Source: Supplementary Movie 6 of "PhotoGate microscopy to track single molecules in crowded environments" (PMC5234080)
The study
The authors develop a microscopy method in which a focused laser bleaches a region of a cell and then repeatedly bleaches its boundary. They apply it to proteins in living mammalian cells, including the receptor EGFR at the cell surface.

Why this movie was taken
It is a bleaching experiment for studying EGFR mobility; the caption describes no repeated bleaching at the boundary. A live COS7 cell (monkey fibroblast line) expresses EGFR tagged with eGFP (grey/white; brightness reports tagged receptor not yet bleached). The main text names mNeonGreen for related experiments; the caption says eGFP. A 17 µm diameter area was bleached with forty outward laser spirals, 200 ms each, then imaged by TIRF, which mainly excites fluorophores near the coverslip. Single panel, 54 x 54 µm, scale bar 10 µm. One frame per second (100 ms exposure, 900 ms dark). The first frame has no printed clock; the last reads 199 s. EGF treatment is not stated for this movie.

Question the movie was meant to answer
How does EGFR fluorescence in the bleached area behave over time, and what does this say about receptor movement in the membrane?

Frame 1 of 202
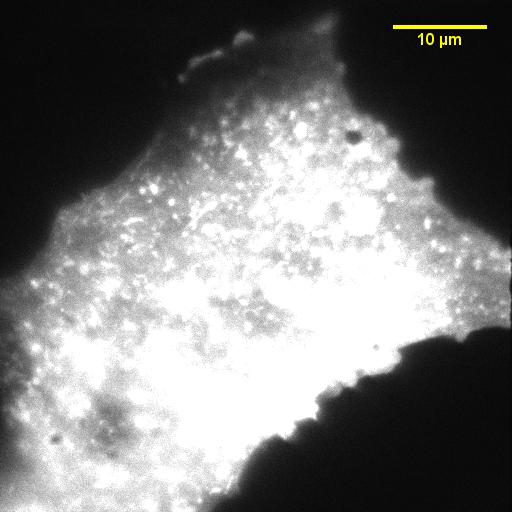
This COS7 cell carries EGFR-eGFP in its plasma membrane. EGFR is a single-pass receptor tyrosine kinase that binds EGF outside the cell, pairs with a second receptor and signals inward. In other work, unstimulated receptors mostly wander laterally in the bilayer, slowed by the cortical actin network and by brief trapping, while endocytosis and recycling exchange them with internal pools. Bleaching destroys the fluorophore but leaves the receptor in place, so any signal returning to the bleached area must come from unbleached receptors diffusing in along the membrane or delivered by vesicles.

At this moment the population appears unbleached: the basal membrane is labelled out to the cell's margins, with no 17 µm dark disc, so this is probably the pre-bleach state. The receptor forms a continuous sheet dotted with brighter puncta, which could be clathrin-coated pits, endosomes close to the membrane or small membrane folds; one marker cannot separate these. A few short streaks may be tubular carriers or ridges. Dimmer patches probably mark membrane lifted away from the coverslip, where TIRF excites less, rather than receptor-free zones. Expression is high enough to saturate the display across the cell's centre, so single receptors cannot be resolved and modest density differences there are hidden.

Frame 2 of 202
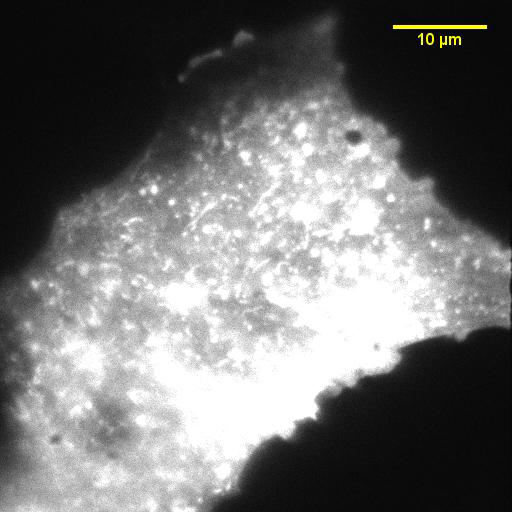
The tagged receptor dims across almost the whole basal membrane, yet the cell's outline and the dimmer patches stay where they were, so the receptor layer has lost signal without being reorganised. Endocytosis could hardly clear so much surface EGFR in the nominal one second, and it would add internal puncta rather than dim everything together. More likely, illumination has bleached part of the eGFP or the evanescent excitation has changed slightly. No 17 µm disc has appeared, so the targeted bleach is still not evident and nothing here measures receptor mobility yet.

With less saturation, puncta and short curved streaks stand out against the diffuse membrane pool toward the cell's centre. Several streaks and isolated puncta keep their positions, fitting anchored structures such as coated pits or membrane folds. Other spots look rearranged, possibly mobile endosomes, but their apparent arrival may simply be unmasking as the surrounding glare falls.

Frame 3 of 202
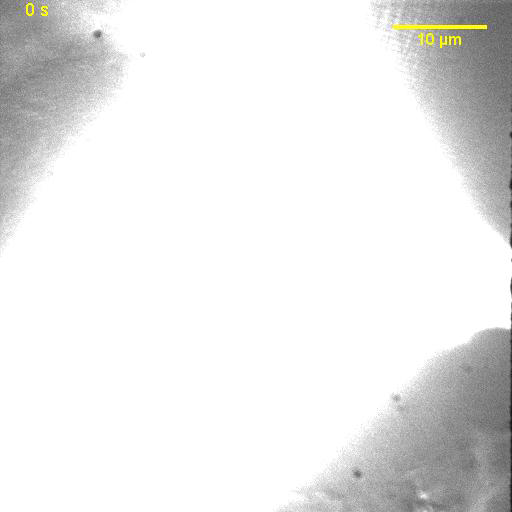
The receptors in the target area are probably being bleached now. As the clock starts at 0 s, light saturates most of the field and brightens even the cell-free glass, where there is no receptor layer to account for it. Surface EGFR cannot multiply or spread off the cell within a frame, so this is most likely scattered or out-of-focus light from the bleaching laser, not a receptor response. The receptor pattern is hidden, and neither the depth nor the edge of the bleach can be judged yet.

Forty 200 ms spirals add up to about 8 s of exposure. At about 0.1–0.2 µm²/s, typical of EGFR in other cells, a mobile receptor would wander roughly 2 µm in that time. Some receptors would therefore probably cross the boundary during bleaching, softening its edge and depleting a rim outside it. The clock's start here supports reading the two earlier, unclocked frames as pre-bleach.

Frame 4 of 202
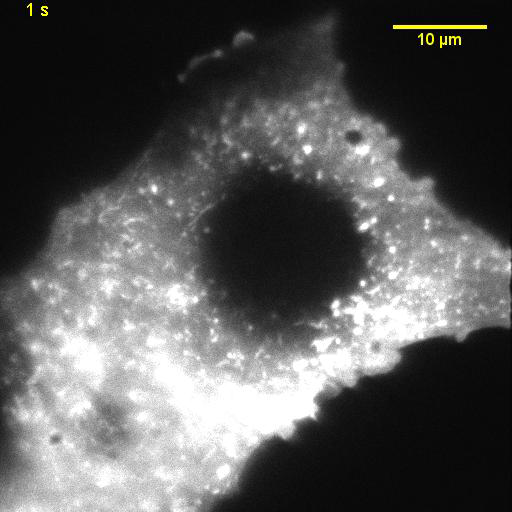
EGFR at the basal surface now has a dark disc about 17 µm across, matching the bleached area. Its tagged receptors have lost fluorescence, but the receptors themselves and the membrane presumably remain. Both the diffuse membrane pool and nearly all puncta are gone from the centre, so structures within TIRF reach were bleached along with freely moving receptor. The cell-free glass is dark again, supporting the stray-light reading of the last frame.

The disc's edge is graded rather than sharp, and the surrounding membrane, which had saturated the display before, is now dimmer than regions farther away. Receptors exchanging across the boundary during bleaching probably contribute, though spill-over laser light could do the same. A few faint puncta sit just inside the lower rim, either partly bleached or newly arrived.

With the mobility assumed earlier, diffusion over the 8.5 µm radius should take roughly 90–180 s, so the centre should refill last.

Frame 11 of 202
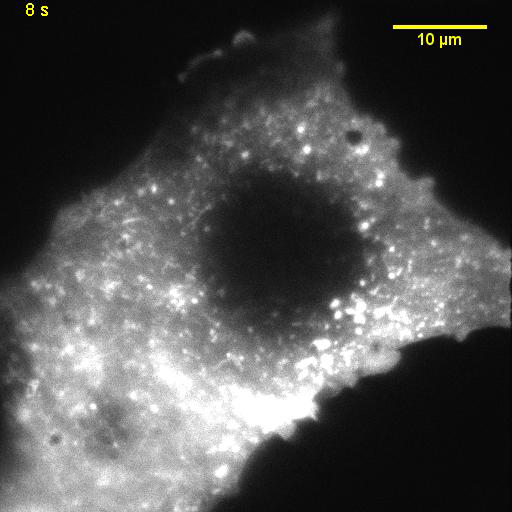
Unbleached EGFR is beginning to move into the bleached disc from its edge. The boundary has softened into a shallow gradient, and signal 1–2.5 µm inside it rises from about 11% to 15% of its pre-bleach level, relative to the far membrane. That fits lateral diffusion: at the assumed mobility, receptors would wander about 2 µm in these 7 s. The centre is still nearly dark, yet it too rises slightly, from about 5% to 7%. Receptors diffusing that slowly could not have crossed 8.5 µm, so a faster-moving pool, exchange with receptor deeper in the cell, or some eGFP recovering from a reversible dark state probably contributes. No scatter of new spots shows vesicles arriving.

The membrane far from the disc dims by about 12% in one step at 3 s, rebounds at 4 s and then dims again. Such reversals are fluctuating excitation, not receptor loss or a steady imaging bleach, so raw brightness understates recovery.

Beside the disc, one punctum travels 2–3 µm in 3–4 s to sit against a brighter neighbour. Such a directed run suggests a motor-driven endosome, probably on a microtubule, rather than a coated pit. Several rim puncta hold still, and the faint ones inside the lower rim persist in place, favouring partly bleached, anchored structures over new arrivals.

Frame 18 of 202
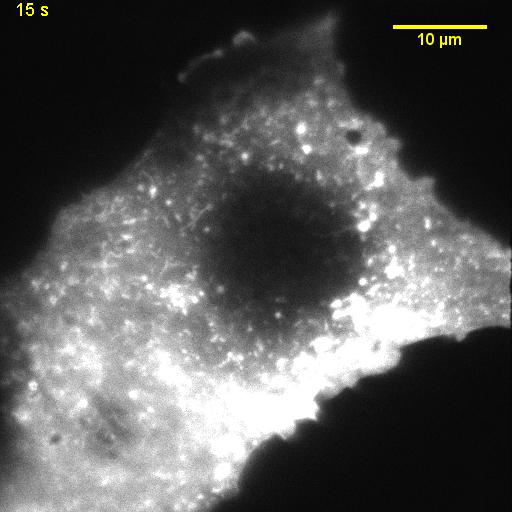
Unbleached EGFR continues to creep inward from the disc's edge, and the rim haze is slightly broader. The core still looks dark, but corrected for brightness changes elsewhere it has reached about 8% of its pre-bleach level, from 5% just after bleaching. At the assumed mobility a receptor would wander roughly 2.5–3.5 µm in 15 s, which explains the rim but not this small central gain; the fast pool, deeper exchange or recovering eGFP suggested earlier remain candidates.

Just inside the lower rim, one punctum that has been faint since the first seconds roughly doubles in contrast at 13 s and stays within about half a micrometre. It could be a vesicle coming closer to the membrane, or an anchored pit collecting unbleached receptors, so some signal may return in packets as well as by diffusion.

The membrane along the nearby cell margin brightens to saturation between 14 and 15 s, while the far membrane brightens by about 6%, too fast for receptor influx. Uneven TIRF excitation, or membrane settling closer to the glass, is likelier.

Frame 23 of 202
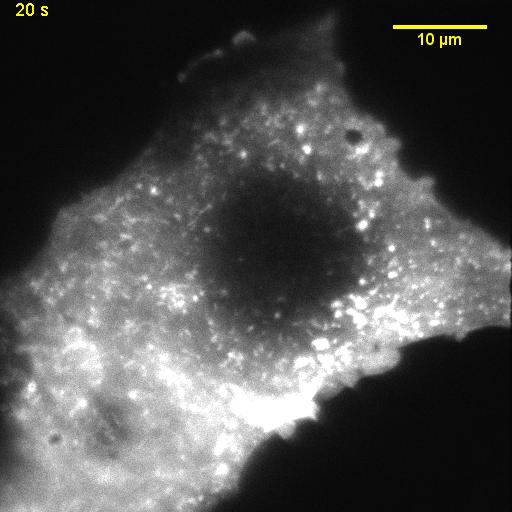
Unbleached EGFR is still seeping in only slowly: the haze inside the disc's lower edge is perhaps slightly broader at 20 s, but the core remains dark. Assuming the same mobility, a receptor would wander about 3–4 µm in this time, so diffusion would not yet have filled an 8.5 µm radius.

The punctum just inside the lower rim holds its place, fitting an anchored pit or a docked vesicle. About 4 µm inside the edge, a much fainter, point-like spot appears within one second at 18 s and stays put through 20 s, well above the noise. Diffusion along the membrane would not concentrate receptor at one point so abruptly; a small vesicle carrying unbleached receptor up to the membrane is likelier.

The receptor-rich margin loses much of its saturation, mostly within one second after 15 s, exposing clustered puncta that were probably there already. Such quick reversal favours fluctuating TIRF excitation over the membrane settling I offered earlier. Larger puncta on the disc's flank mostly stay put, so the receptor-bearing structures show no wholesale reorganisation.

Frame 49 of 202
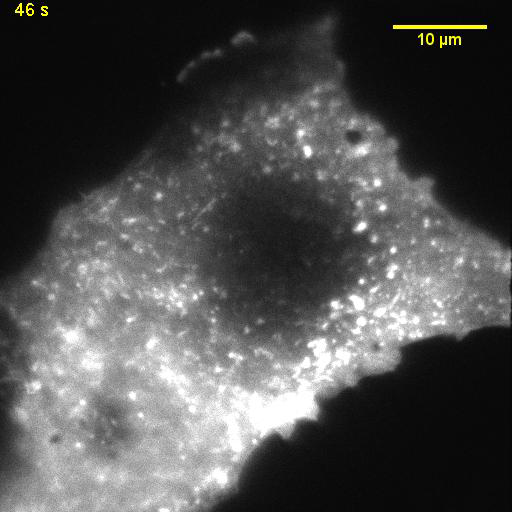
Unbleached EGFR has now spread further into the disc. The haze reaches deeper from the edge, the darkest core has shrunk, and the centre is at about 13% of its pre-bleach level by 46 s, relative to the far membrane, from 9% at 20 s. A gradient that broadens without a new boundary fits lateral diffusion. From the graded edge left by the bleach, free diffusion would put the centre near 8% at 0.1 µm²/s or 15% at 0.2, so a still-dark centre does not require an immobile pool.

A receptor carrier also enters the core. A faint curved body appears near the centre at 27 s, becomes a short rod and shifts nearly 4 µm by 30 s, about 1 µm/s. From about 33 s a small body of similar size stays close to that track, brightening, fading and changing shape. If it is one object, it is probably an endosomal tubule that ran along a microtubule and then became tethered. The point-like spot noted earlier is visible throughout. Such packets are too few to explain the smooth haze.

The punctum inside the lower rim seems to creep nearly 2 µm sideways while neighbouring bright puncta barely shift. If it is the same object, my anchored-pit reading is weakened; a slowly transported or loosely tethered vesicle is likelier. Many puncta beyond the disc also rearrange, suggesting that part of the receptor-bearing population is mobile endosomes.

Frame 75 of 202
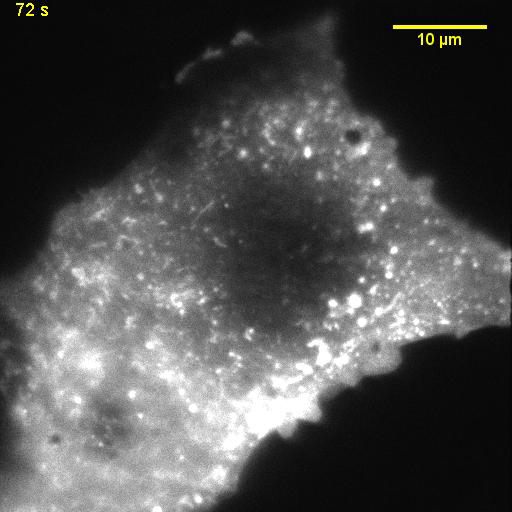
Unbleached EGFR keeps diffusing into the disc. The inner haze is denser and the edge on the side away from the large puncta is harder to place. A dim core remains, but it is gaining steadily: from about 13% to 17% of its pre-bleach level since 46 s, several times the flicker. Free diffusion from the bleach's graded edge would put it near 12% at 0.1 µm²/s or 24% at 0.2, so the dark centre still need not mean trapped receptor.

Membrane carriers also hold labelled receptor inside. The small body deep in the disc sharpens into a streak by 50 s and pivots within about a micrometre, fading and returning as if moving in and out of the TIRF field. A curved streak about 1–2 µm long shows inside the flank by 72 s. These are probably tubular endosomes, adding local packets, not the haze. The point-like spot, steady in brightness since 18 s, fades within two or three seconds at 66 s, through departure, bleaching or fusion.

On the opposite flank, one large irregular punctum becomes compact and round, and the cluster near the margin rearranges. Endosomes may be fusing there, but clustering below resolution would look alike.

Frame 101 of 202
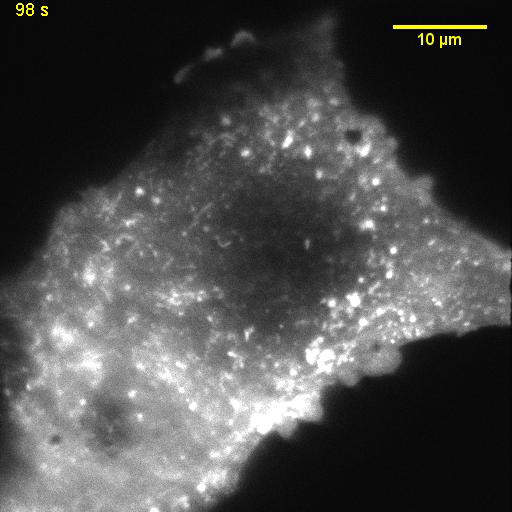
Unbleached EGFR is still refilling the disc only gradually. The inner edge is more blurred, and the core, though dark, has reached about 19–20% of its pre-bleach level, from 17% at 72 s. This starts to constrain mobility: from the graded edge the bleach left, free diffusion would put the centre near 31% at 0.2 µm²/s and 16% at 0.1. The core lies closer to the slower case, and to values reported for EGFR-eGFP in CHO cells, 0.11 µm²/s by FCS and 0.067 by FRAP (PMC6650801). Yet it was ahead of that slow case in the first 20 s, so one freely diffusing population does not fit the whole course.

The tethered carrier deep in the disc becomes more distinct. From 79 s its streak is brighter and steadier, alternating between a rod and a compact body in the same place through 98 s; the tubule has probably settled closer to the membrane. The curved streak inside the flank bends into a hook without leaving its place, more like a flexible tubular endosome than a fixed ridge.

Near the margin, the irregular cluster breaks up into rounder, lobed bodies over several seconds, probably endosomes jostling or separating, while nearby large puncta barely move.

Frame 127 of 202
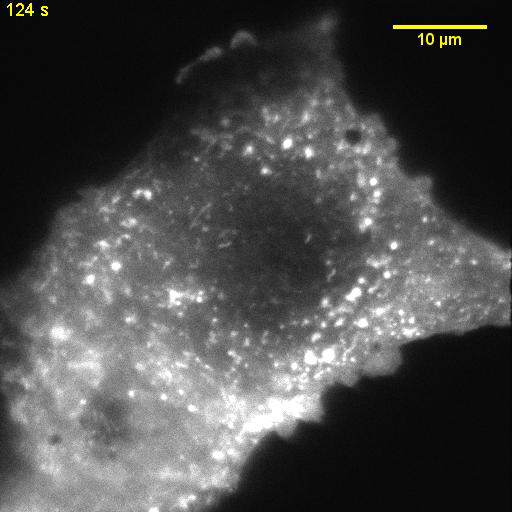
EGFR in the disc is still recovering only partially. The dark core has shrunk slightly and stands at about 22% of its pre-bleach level, from 19–20% at 98 s, with the dimming of the surrounding membrane allowed for. Free diffusion from the graded edge would give about 21% at 0.1 µm²/s and 38% at 0.2. The slower value now fits the centre, though an early-arriving fraction plus slow or trapped receptor would fit as well.

The main event is a receptor tubule leaving the margin's endosome cluster. A bright rod 2–3 µm long extends from the cluster at 104–105 s and separates by 106 s. It slides along the cell margin, turns inward at 109–111 s, then runs straight past the flank endosomes, fading near a large punctum by 117–118 s. It covers more than 10 µm at roughly 1 µm/s. That is probably endosomal tubule fission followed by motor-driven transport along microtubules; in other cells, fission of such tubules releases cargo for recycling. A short streak also appears inside the disc's edge and persists, a local packet of receptor.

The deep streak keeps reorienting in place, as a tethered tubule would. The lobed margin cluster resolves mainly into two round bodies, supporting separation over fusion.

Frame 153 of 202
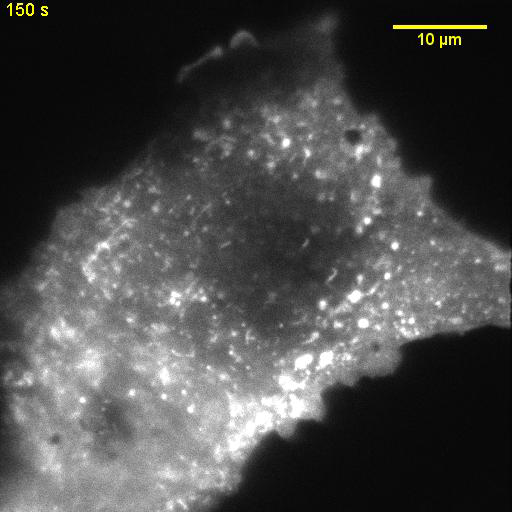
Unbleached EGFR is still mixing into the disc slowly. The remaining core is a little paler and its edge harder to trace, but at about 24% of its pre-bleach level the centre is still clearly below the surrounding membrane. Free diffusion from the graded edge would by now give about 43% at 0.2 µm²/s or 25% at 0.1. The deficit therefore favours the slower case, or a faster pool combined with some retained receptor. Imaging bleach acts on the far membrane too, so it cannot account for much of a deficit measured against it.

Carriers inside the disc remain confined: the deep streak pivots in place, the hook-shaped one straightens, and the one near the edge becomes a rod nearly 2 µm long. Such bending fits tethered tubular endosomes. A faint, diffuse patch also appears in the lower core from about 137 s, possibly a vesicle nearing the membrane from deeper in the cell.

On the flank, two neighbouring puncta close together and become one compact body by 150 s, through endosome fusion or unresolved docking. On the opposite side of the cell, separate puncta give way to a bent chain several micrometres long, probably endosomes or tubules aligned along a microtubule.

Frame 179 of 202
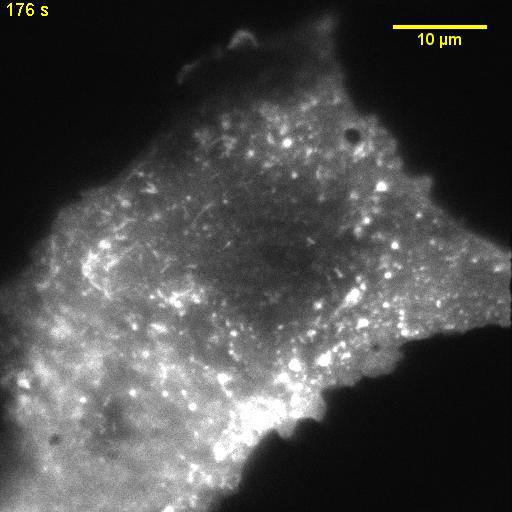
Unbleached EGFR is still diffusing into the disc slowly. The core is only slightly paler, at about 26% of its pre-bleach level, and its edge now fades into the surrounding membrane, but a central deficit remains. Free diffusion from the graded edge would by now give about 48% at 0.2 µm²/s or 29% at 0.1. The centre has slipped just below the slower case after starting ahead of it, as a mixture of faster and slower or trapped receptors would.

The carriers inside the disc keep changing shape within about a micrometre: the one near the edge curls, swings round and shortens, while the deep streak pivots again. The pale patch in the lower core persists without sharpening into a vesicle, so a docking event is not supported.

On the flank, a compact body shows a thin tail at 154 s, then becomes elongated and lobed, probably a tubulating endosome or several docked together. Across the cell, the bent chain spreads into a hooked, branching array, as carriers on crossing microtubules might. The margin alternately saturates and clears within seconds, again more like excitation flicker than receptor accumulation.

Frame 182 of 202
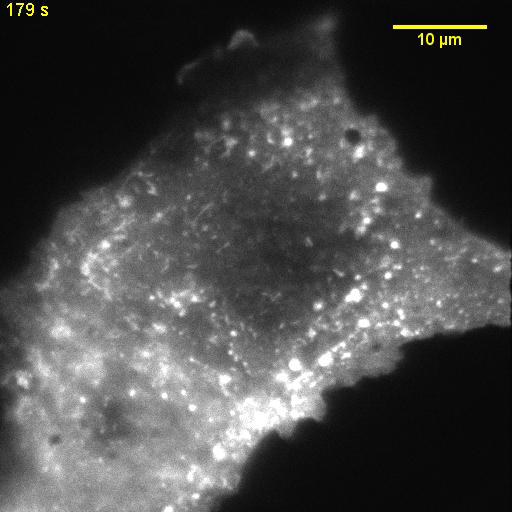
EGFR in the disc shows no measurable further recovery over these 3 s, as diffusion predicts: at either assumed mobility the central signal should rise by less than one percentage point, well below the flicker. The core remains darker than the surrounding membrane, so slow diffusion and partial trapping are still unresolved.

The receptor carriers change much faster. The lobed flank body loses its trailing extension by 178 s and becomes compact; its tubule may have retracted, detached or left the TIRF field. Inside the disc's edge, the short rod swings to a new angle in place, and the deep streak also turns, again fitting tethered tubules. The pale patch in the lower core now resolves into fine, short lines, so I should revise my last note: it is probably a small tubular carrier coming closer to the membrane, though fusion is not shown.

The margin's saturation falls at 177–178 s and partly returns at 179 s, too reversible to be receptor loss.

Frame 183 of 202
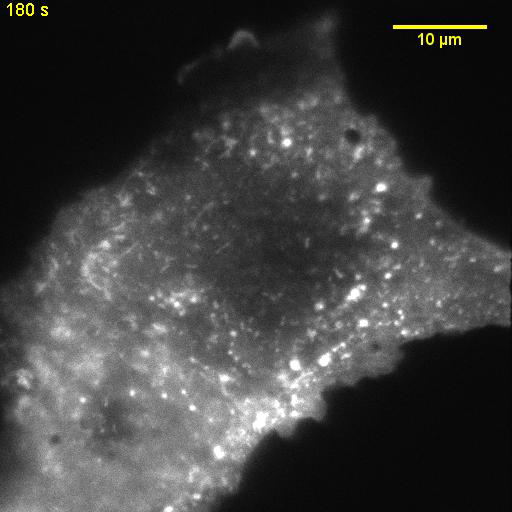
The surface EGFR pool does not measurably redistribute in this second. Membrane over much of the cell dims together and the saturated margin clears, while the cell edge holds its position. Receptors could not leave so wide an area that fast by diffusion or endocytosis, so this is another excitation fluctuation. The disc's core is still darker than its surroundings and adds nothing new about mobility.

With less glare, the margin's receptor-rich mass resolves into separate puncta and a thin, nearly straight line about 2–3 µm long beside a round body. The line could be a tubular endosome lying along a microtubule, or a membrane ridge. Because saturation covered this spot a second earlier, I cannot say it has just formed.

The deep streak in the disc turns slightly again without leaving its place, as a tethered tubule would. The fine lines in the lower core fade with the general dimming, so their loss of contrast is not evidence of fusion or departure.

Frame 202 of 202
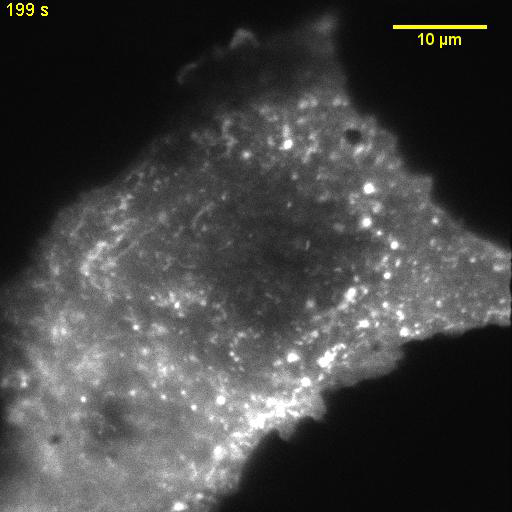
EGFR mixing into the disc remains incomplete at 199 s. The edge is now broad and hard to place, and the centre ends near 28–29% of its pre-bleach level, a gain of only about two points over these 19 s. The whole cell stays dimmer after the drop at 180 s and brightens only slightly at the end, so the gain shows only relative to the far membrane. Free diffusion from the graded edge would by now give about 51% at 0.2 µm²/s or 32% at 0.1. The inward-softening gradient therefore supports a laterally mobile pool, but the centre ran ahead of the slower prediction early and falls short of it now. Mixed mobility, partly trapped receptor, deeper exchange or recovering eGFP remain unseparated.

Endosome-like carriers keep remodelling. Beside a round body near the margin, lines 2–3 µm long are clearest at 190–193 s, then give way to a compact, lobed cluster by 199 s, as tubules extending and retracting or leaving the TIRF field would. Another flank punctum shifts about 1 µm. The deep streak stays anchored, but the short rod inside the disc's edge is no longer distinct, so its tether was probably temporary. These local packets still cannot explain the smooth haze.

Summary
EGFR-eGFP lies in the basal membrane as a diffuse, laterally mobile pool, with brighter puncta and tubules that are probably mostly endosomes. Before bleaching, the receptor layer covers the cell's base. Around 0 s, stray laser light hides the cell. By the next frame, a 17 µm disc has lost fluorescence, its centre down to about 5% of the pre-bleach level, and the surrounding membrane is dimmer too. By 8 s the boundary has softened. Relative to far membrane, the centre reaches about 9% at 20 s, 13% at 46 s, 19–20% at 98 s, 24% at 150 s and 28–29% at 199 s. The broadening edge is best explained by unbleached receptors diffusing along the membrane while bleached ones mix outward. Carriers add local packets too sparse to explain the haze: a point-like spot from 18 to 66 s, and a tubule that seems to run into the core at 27–30 s and then pivots in place. Outside the disc, a tubule leaves an endosome cluster at 104–106 s and runs more than 10 µm at about 1 µm/s. Brightness jumps, including a lasting 12–15% drop at 180 s, are excitation changes. Because EGF treatment is not stated, none of this can be assigned to receptor activation.

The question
Bleached-area fluorescence returns gradually from the edge and incompletely over 199 s (frames 4, 11, 49, 75, 101, 153 and 202), supporting a laterally mobile EGFR pool. From the actual graded edge, free diffusion would bring the centre to about 32% by the end at 0.1 µm²/s and 51% at 0.2. The endpoint is therefore close to 0.1, similar to EGFR-eGFP in CHO cells (0.11 by FCS, 0.067 by FRAP, with 14% immobile; PMC6650801). However, the centre rises earlier than a single slow pool allows, 9% against a predicted 6% at 20 s, and later falls slightly short. A mixture of faster, slower and trapped receptors would do this. So would exchange with deeper receptor, or reversible eGFP dark states, which can mimic anomalous diffusion in such experiments (PMC4169462). Neither one diffusion coefficient nor an immobile fraction follows from this movie alone. In the study's 4 µm spot bleach of the same receptor, the centre regains about 77% and is still rising, so most receptor is mobile over that shorter distance. Practically, one bleach does not keep the area clear. That is a reason to bleach the boundary repeatedly, though this movie does not test that remedy.

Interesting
The disc's centre brightens in the first 8–20 s, before slow diffusion could cross 8.5 µm. The rise is clear, the cause a guess. Repeat the bleach on fixed cells, where only recovering eGFP could return, and vary the disc size.

Small streaks inside the disc pivot and bend while staying within about a micrometre, notably the deep one from about 33 s to the end, while the rod at 104–118 s travels far. They may be the same kind of endosomal tubule, tethered or moving. Confidence in the motion is good, in the identity moderate. Co-image Rab11, EHD1 or SNX markers with microtubules, then depolymerise the microtubules.

Receptor-bearing structures on the opposite flank become a bent chain by 150 s and a hooked array by 199 s. Carriers may be collecting along microtubules, although membrane ridges are possible. Confidence is moderate to low. Test with a tubulin label, a membrane dye and dynein or kinesin inhibition.

Large bright bodies stay mostly outside the disc, even at 199 s. Bleaching of local endosomes, slow exchange, or exclusion by an overlying nucleus could explain this. The absence is fairly clear, the cause a guess. Label the nucleus, bleach elsewhere, and track endosomes with a second, unbleached marker.

